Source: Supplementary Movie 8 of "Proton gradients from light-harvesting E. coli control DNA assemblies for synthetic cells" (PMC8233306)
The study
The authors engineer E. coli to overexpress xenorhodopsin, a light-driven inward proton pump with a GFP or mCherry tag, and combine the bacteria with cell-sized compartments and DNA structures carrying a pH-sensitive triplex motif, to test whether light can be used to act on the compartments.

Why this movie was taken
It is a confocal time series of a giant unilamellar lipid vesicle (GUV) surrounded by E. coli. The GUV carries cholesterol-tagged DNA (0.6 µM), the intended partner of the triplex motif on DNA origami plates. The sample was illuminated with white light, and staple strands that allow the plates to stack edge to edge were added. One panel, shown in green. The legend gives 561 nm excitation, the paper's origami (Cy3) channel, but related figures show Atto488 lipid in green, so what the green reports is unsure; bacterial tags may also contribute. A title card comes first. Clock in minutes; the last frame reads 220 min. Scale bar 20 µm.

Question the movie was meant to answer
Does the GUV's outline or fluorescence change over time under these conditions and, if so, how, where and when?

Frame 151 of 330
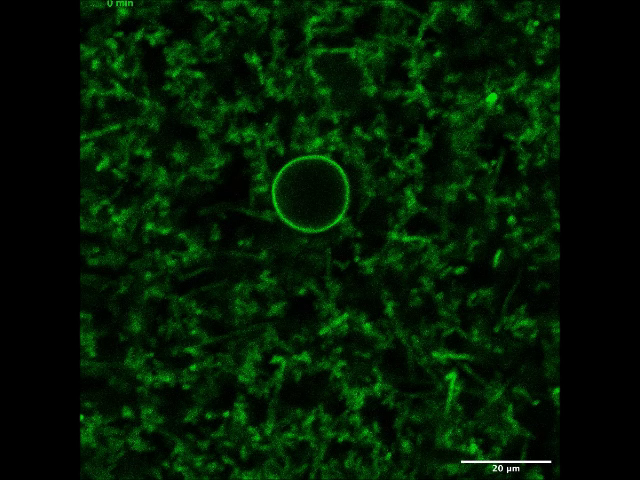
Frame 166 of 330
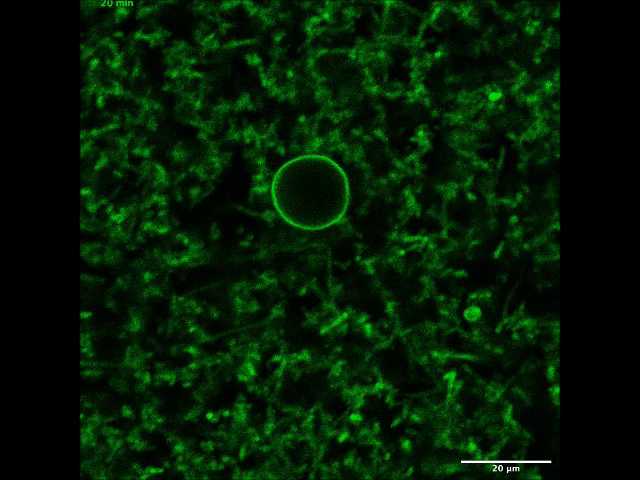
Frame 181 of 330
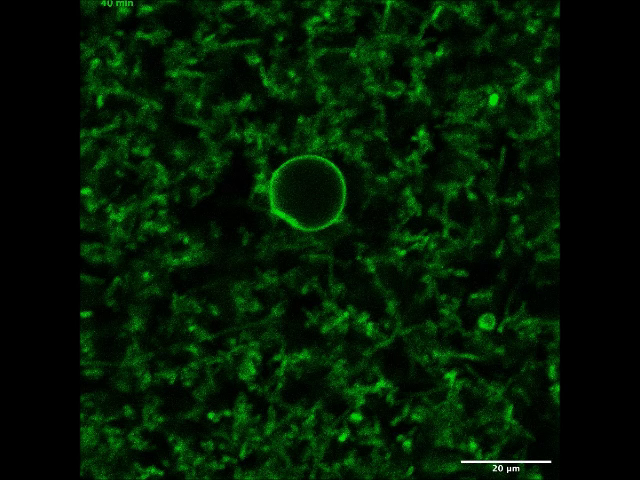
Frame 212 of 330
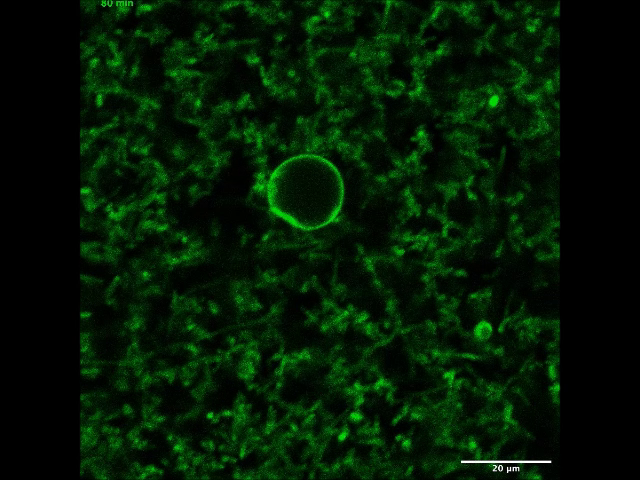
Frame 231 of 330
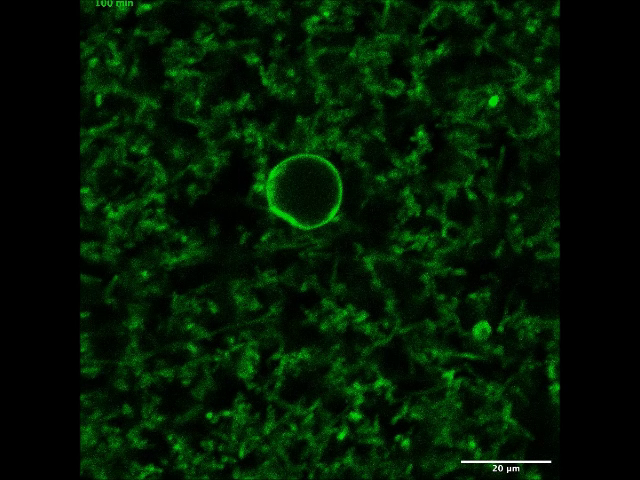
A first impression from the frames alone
The first facet forms where a bacterial clump and filament had just reached the membrane, and that material is largely gone when the facet appears. At 20 min a filament ending in a small clump reaches the lower-left rim, which is still thin and curved. At 40 min the clump is no longer distinct, only a faint strand remains, and the same stretch of rim is bright, thick and straight. Deformation therefore starts at a contact site rather than evenly. A coated bacterium may hand over material, seed a stacked patch or raise pH locally; it may also simply spread flat against the bilayer. The contact and the facet are seen. The causal link is inference from one event between two images 20 min apart.

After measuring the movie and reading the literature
Vesicle flattens beside a bacterial clump, perhaps by chance
In one vesicle among bacteria, the first flat, bright side appears between 20 and 40 minutes with its corner at a bacterial clump that had been there since the start and partly stays, and this single event cannot show whether the clump caused it.

A lipid vesicle with DNA anchors sits among light-driven E. coli, and DNA plates can stack into stiff sheets on it. The reader proposed that the first flat side begins where a bacterial clump had just reached the membrane, and that the clump is then largely gone. This rests on one event in one vesicle, and the many-vesicle test it needs cannot be run here.

The flat side is real. The movie has twelve images, 20 min apart. Between 20 and 40 min the lower-left rim brightens by 47%, widens from 1.0 to 1.5 µm and departs inward from a circle by 3.5 px, against 1.0 px before. Peak gain is about four times the largest in the previous interval, it lasts to the end, and neighbouring bacteria hold still.

The bacterial part needs correcting. The clump was already near the rim at 0 min. It lies at the corner of the flat side, about 30° from its deepest point. Its signal falls by 43% or 54%, depending on the measure, and a remnant stays in place while the vesicle moves about 0.65 µm toward it. The in-plane loss, about 4,000 units, is smaller than the facet's gain of 8,400-12,200, so spreading alone is unlikely but not excluded.

Does contact cause the facet? Untested. Bacterial signal around the rim does not predict where it brightens or flattens by 40 min (p 0.47 and 0.63). But the same test, given an artificial patch exactly at the clump, also misses it (p 0.30), so the null is weak. Against my reading, 11% of rim points lie as near a contact as the corner does, and by 60 min three of four contact peaks had brightened (p 0.04, uncorrected; 0.22-0.23 later). For it, cell-free vesicles form similar facets, so bacteria are not needed; four of four unlit vesicles stay round with bacteria beside them, and in one of four lit ones the marked deformation is opposite a large clump (by eye). None of this tells whether contact can choose the site once plates are ready to stack.

The paper reports flat sections and kinks and plots a circularity drop at 20-40 min on a matching time base. I found nothing on facet position and contact. In Fig. 5c thick stretches are mostly lipid-coloured, so the movie's brightness cannot be read as DNA plates.

My reading: ordinary patchy DNA-sheet deformation (about 65%), with the clump a neighbour, or less likely (about 22%) an anchor for one corner.

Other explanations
1. Contact pins or pulls the membrane and sets the corner from which the flat side extends (about 22%). For: vertex at the clump, held at 148-160° to 220 min, GUV shifts toward it; 3 of 4 contact peaks gain by 60 min, p 0.04 uncorrected. Against: one event, vertex chosen after seeing it; 44° and 184° contacts had gained nothing clear at 40 min (-9, +19) and 274° never gained.
2. Clump hands over or spreads its material (about 6%). Loss is about 4,000 units; the facet gained about 12,200 with the full rim window or 8,400 counting only the inner side. The clump's total, 9,300, exceeds the smaller figure, but over half the box sum remained. In-plane loss is too small by 2-3 times; out-of-plane supply and a different dye are not excluded.
3. Local pH rise at pumping bacteria (about 4%). The brightest neighbours (184°, 274°) are not where the first large facet forms. Local pH not measured.
4. Focus, tilt or display artefact for the facet (about 3%). Change far above the previous step, lasts 180 min, neighbours stable; slow drift or deflation may contribute.

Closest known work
Nearest: PMC8233306 (source, opened): same facets, kinks and 20-40 min drop, also cell-free facets. Left as new: only the position of one facet's corner at a bacterial clump, with cause untested.
PMC12095062 (opened, passages): RNA origami nanotubes deform GUVs from inside; lower circularity; no bacteria.
PMC11790494 (opened, passages): DNA nanorafts whose local order remodels GUVs; no bacteria in passages read.
PMC5824810 (opened, passages): curved DNA origami tubulate GUVs; non-curved ones caused no significant change; different outcome.
PMC9536516 (opened, passages): membrane-anchored DNA adheres E. coli-derived spheroplasts to giant vesicles for fusion; same contact theme, adhesion engineered.
PMC9407364 (abstract only): motile E. coli inside vesicles deform them; different mechanism.
In 6 searches I found no report of bacterial contact seeding a DNA sheet on a vesicle; the search covers titles and abstracts only.

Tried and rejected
Map test of bacterial signal (0 and 20 min) against gain and flattening at 40, 100, 220 min: smallest p 0.27. Repeated with inner rim only: p 0.57, 0.18, 0.38, 0.62 at 40, 60, 120, 220 min from the 20 min map; positive controls show it misses a single patch at the clump. Contact-peak count: 1, 3, 3, 3 of 4 at those times, p 0.69, 0.04, 0.23, 0.22; the 0.04 goes against my reading but is uncorrected. Shape measure on Movies 6 and 7: round; it finds Movie 8's facet. My first fluorescence budget (12,200) included outside light; inner-only is 8,400. A check gave no output and was rerun as a check.

